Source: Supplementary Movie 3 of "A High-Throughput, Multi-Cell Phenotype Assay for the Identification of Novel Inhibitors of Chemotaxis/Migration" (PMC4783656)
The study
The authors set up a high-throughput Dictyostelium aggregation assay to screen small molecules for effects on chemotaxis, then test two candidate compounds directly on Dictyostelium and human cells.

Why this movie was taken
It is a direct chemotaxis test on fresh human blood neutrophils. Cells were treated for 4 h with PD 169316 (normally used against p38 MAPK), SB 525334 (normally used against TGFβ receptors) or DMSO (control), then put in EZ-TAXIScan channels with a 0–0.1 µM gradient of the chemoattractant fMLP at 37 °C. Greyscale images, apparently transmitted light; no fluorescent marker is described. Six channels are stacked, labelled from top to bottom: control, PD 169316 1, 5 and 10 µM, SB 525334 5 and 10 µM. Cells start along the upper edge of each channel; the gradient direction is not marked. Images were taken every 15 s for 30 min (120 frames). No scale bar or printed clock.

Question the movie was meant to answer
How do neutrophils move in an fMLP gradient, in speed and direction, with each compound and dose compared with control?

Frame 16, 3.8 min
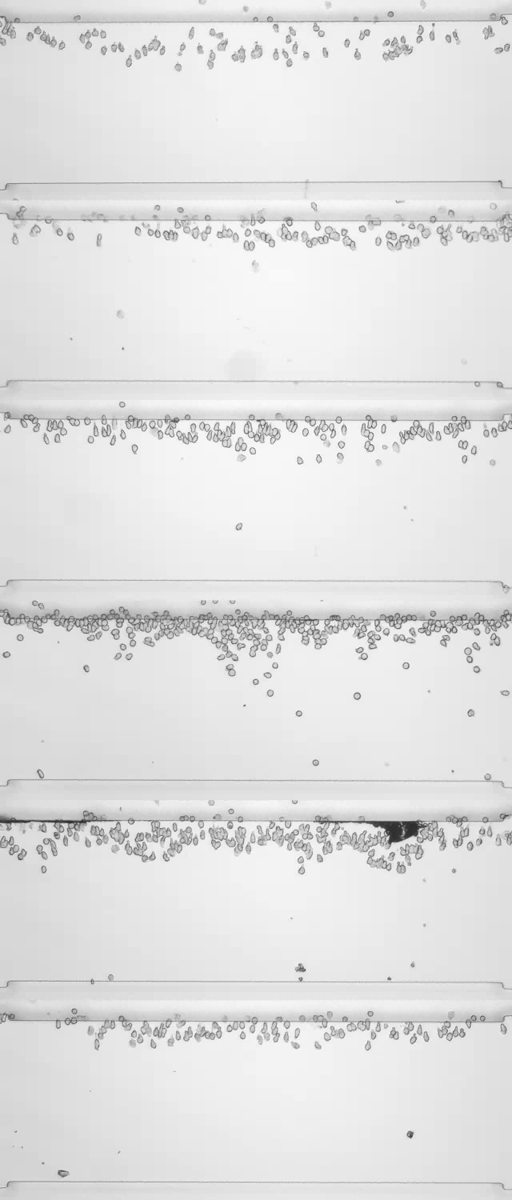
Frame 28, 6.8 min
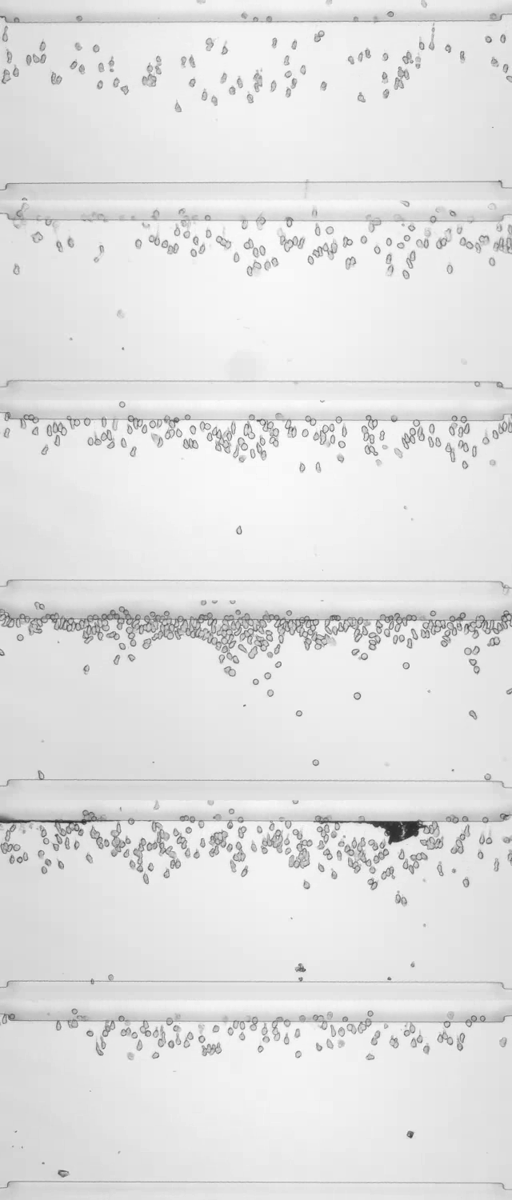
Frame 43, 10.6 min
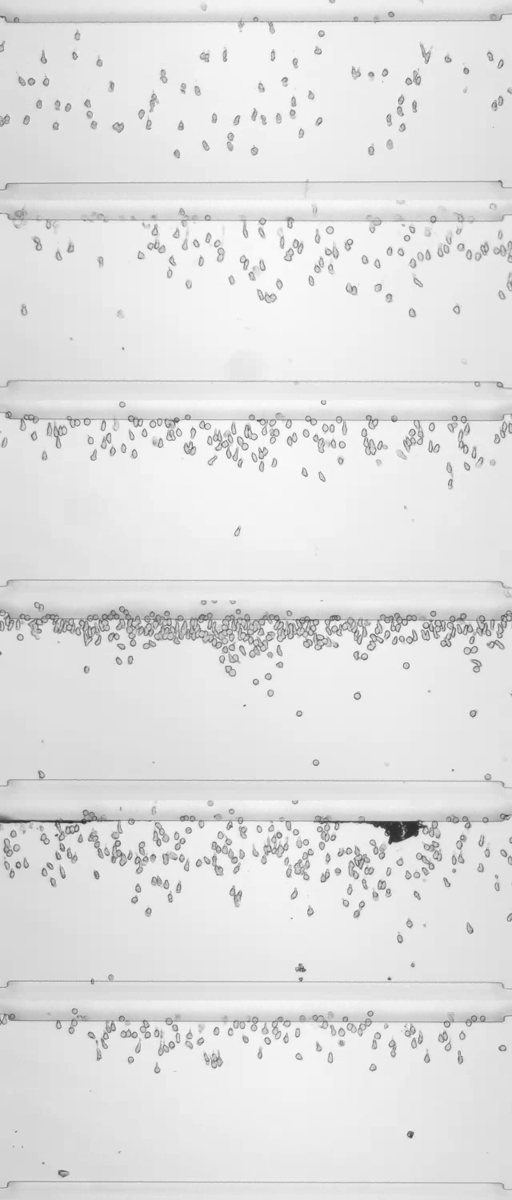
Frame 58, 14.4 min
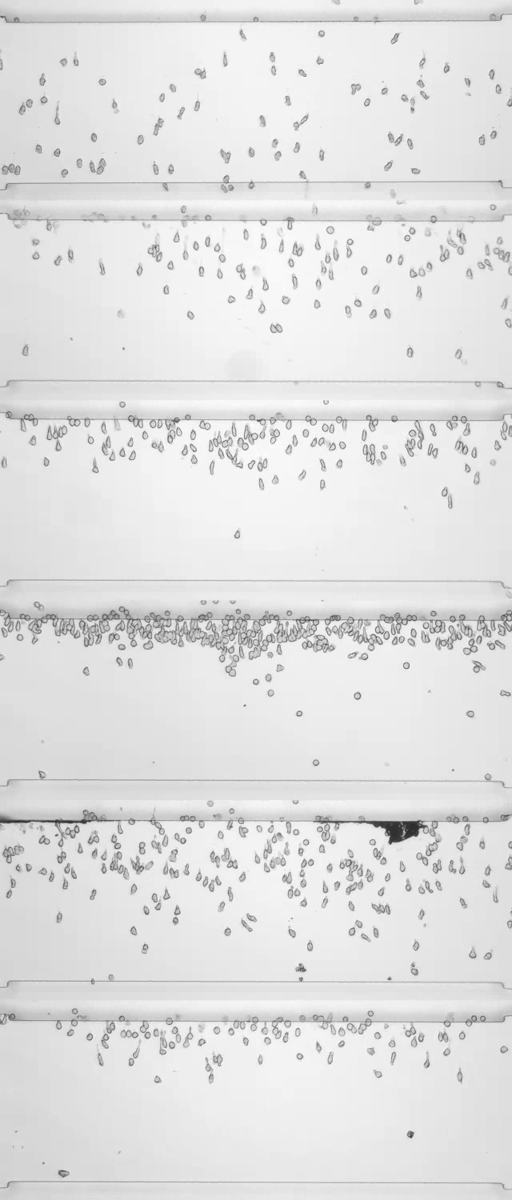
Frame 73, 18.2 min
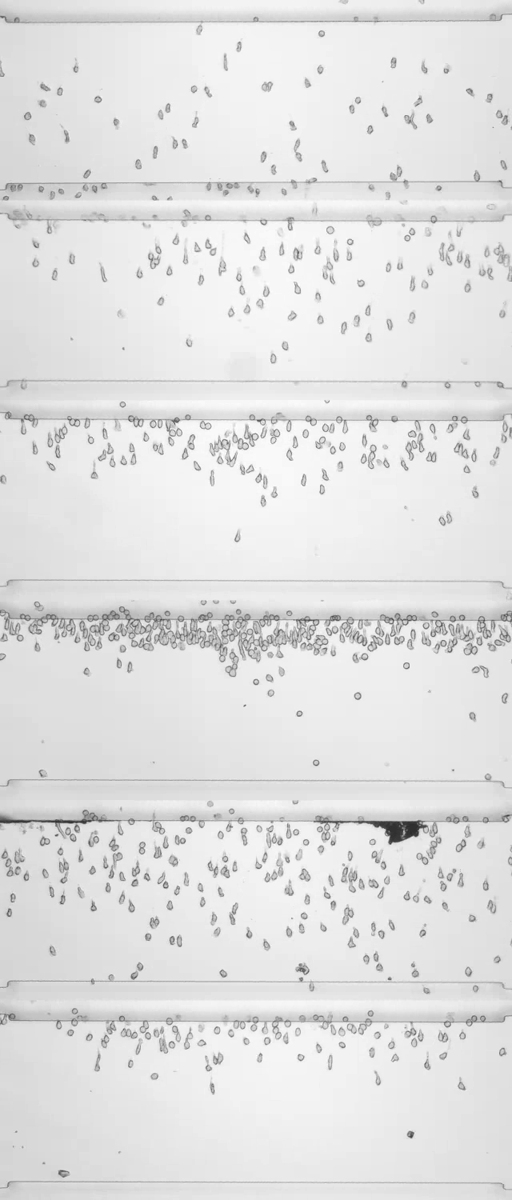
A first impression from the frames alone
The two 10 µM drugs fail with opposite time courses. Seen: SB 525334 cells elongate by about 1.5-2.5 min, as early as control, move one to two diameters, then stall by about 10 min and stay stalled. PD 169316 cells elongate only at about 3 min, hold near the edge, then loosen and grow tails from about 20 min. Inference: SB 525334 may spare initiation but block a maintenance step such as adhesion turnover, rear release or energy supply. PD 169316 may delay the start and then wear off, perhaps by washout if the channel medium lacks drug. A shared non-specific toxicity would not readily give opposite trends. The dense loading of the PD channel is a serious confounder.

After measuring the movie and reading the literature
Two drugs stop neutrophils on different time courses
In one recording, neutrophils given 10 µM SB 525334 set off towards the bait but nearly all halted within about 15 minutes (41 of 75 moving at 3 min, 6 of 91 at 29 min), whereas those given 10 µM PD 169316 hardly started and only slowly did a minority begin to crawl (5 of 129, then 25 of 214).

What cannot be tested comes first: each drug has one channel and there is no second neutrophil film, so nothing here shows that the difference would repeat, or why it arises.

A neutrophil in a gradient must start, by polarising, and keep going, by extending its front and freeing its rear. The first reader proposed that the two drugs at 10 µM fail at different steps.

The pixels bear out different time courses. With SB 525334, 41 of 75 detected cells move at 3 min, 9 of 87 at 12 min and 6 of 91 at 29 min; mean speed falls from 1.7 to 0.04 px/min. With PD 169316, 5 of 129 move at 3 min, 5 of 195 at 12 min and 25 of 214 at 29 min. Crowding is unequal, but comparing cells with similar numbers of neighbours gives a fall for SB and a rise for PD in all three classes.

Tracks separate the two steps. Under SB the chance of a moving cell stopping within 2 min goes from 0.25 to 0.82. Under PD stopping stays near 0.6, and starting goes from 0.045 to 0.092. Of 19 SB movers followed to 15 min, 12 had stopped, against 0 of 15 at 5 µM and 1 of 11 in control; many tracks are lost before then.

Several measurements narrow the claim. SB does not truly spare starting: control elongates sooner and moves more than four times faster. PD movers stop even faster than early SB movers, so PD is not only a starting defect, and about 90% still do not move at the end. Control and 1 µM PD also slow, and cells near the edge slow in every channel.

Mechanism is untested. Washout is weak because 5 µM PD keeps the same moving fraction (31 of 143, 29 of 160), though Methods do not say whether drug was in the channel. Failed rear release is an impression from tails, not counted. Toxicity of SB is open. The Dictyostelium film shows no burst and halt.

The paper's text gives run averages only, but Figure 5A prints time-coloured tracks in which SB 10 µM cells move early and pile up. Slow starting under p38 inhibition and slow movement from poor rear release in this same assay are known kinds. I rate this a real but modest contrast in one recording.

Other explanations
1. One general decline (desensitisation, fading gradient, rising adhesion) seen from different starting levels; SB10 is the extreme. FOR: control 7.9 to 3.7 and PD1 3.5 to 1.1 px/min; edge laggards stop everywhere. AGAINST: SB5 86/203 still moving at 29 min; PD10 rises. About 0.25.

2. PD wears off by washout. FOR: PD10 starts double; Methods do not say drug was in the channel. AGAINST: PD5 shows no recovery in the moving fraction (31/143 at 6 min, 29/160 at 29 min; difference +0.012, -0.036 to 0.058), and SB10 worsens under the same handling. For it: PD5's per-track start rate goes 0.083 to 0.115, though intervals overlap. About 0.2.

3. Crowding or unequal loading. FOR: cell-covered area at the start 5058 v 1377 px; PD10 cell number keeps rising as cells enter from the edge. AGAINST: opposite signs within every neighbour class. Cells far ahead of the crowd do not run off: of 23 PD10 detections beyond y 40 at frame 2 most have a cell within 6 px of the same spot at frame 120, and several stay round throughout; but others do change shape, and some round ones may be dead or not neutrophils. About 0.15.

4. Late attractant delivery to channel 4. Could explain the 1-1.5 min shape delay, not the following 25 min. About 0.1, for the delay only.

5. SB toxicity. FOR: lasting halt. AGAINST: outlines still change (not counted). No neutrophil viability data in the paper. Cannot be excluded; about 0.2.

Not mutually exclusive.

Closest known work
Nearest: PMC9630475 (opened, passages): H. pylori-infected human neutrophils in EZ-TAXIScan with fMLF polarise but move slowly with unretracted rears. Same assay and similar look to stalled SB10 cells; differs in cause, and the passages read give no stopping rate within a run.
PMC3603207 (opened, passages): p38 inhibitor SB203580 impairs initiation of neutrophil crawling and lowers velocity and chemotaxis index in mouse. Like PD10 in kind; other drug, attractant and species, no slow recovery in the passages read.
PMC3882058 (opened, passages): compounds inhibit mouse neutrophils in EZ-TAXIScan, PF1052 leaves them round. Like PD10 in kind; other compounds.
PMC5342050 (opened, passages): p38 and LPS effect on chemotaxis; no start/stop kinetics in the passages read.
PMC5085153 (listing only, a check, not opened).
Left as new: for these two drugs in neutrophils, the time-resolved contrast of stop and start rates; the searches found only the source paper on them. The SB stall itself is already visible in Figure 5A.

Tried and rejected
- First segmentation script returned nothing; replaced.
- Blob detections miss crowded cells and can mark both ends of one cell, so speed was taken by template matching and close detections merged before tracking.
- Near-edge slowing as SB-specific evidence: rejected, all channels show it.
- Crowd spreading as the whole PD effect: rejected by neighbour classes.
- Washout as preferred reading: not kept, PD5 moving fraction does not recover.
- My earlier statement that isolated PD cells are all round and immobile: narrowed, some change shape and a few shift.
- My earlier 'flickering fronts, pinned tails' as evidence: lowered to an uncounted impression.
- Onset from speed in the first 2 min: not used because of shared drift.

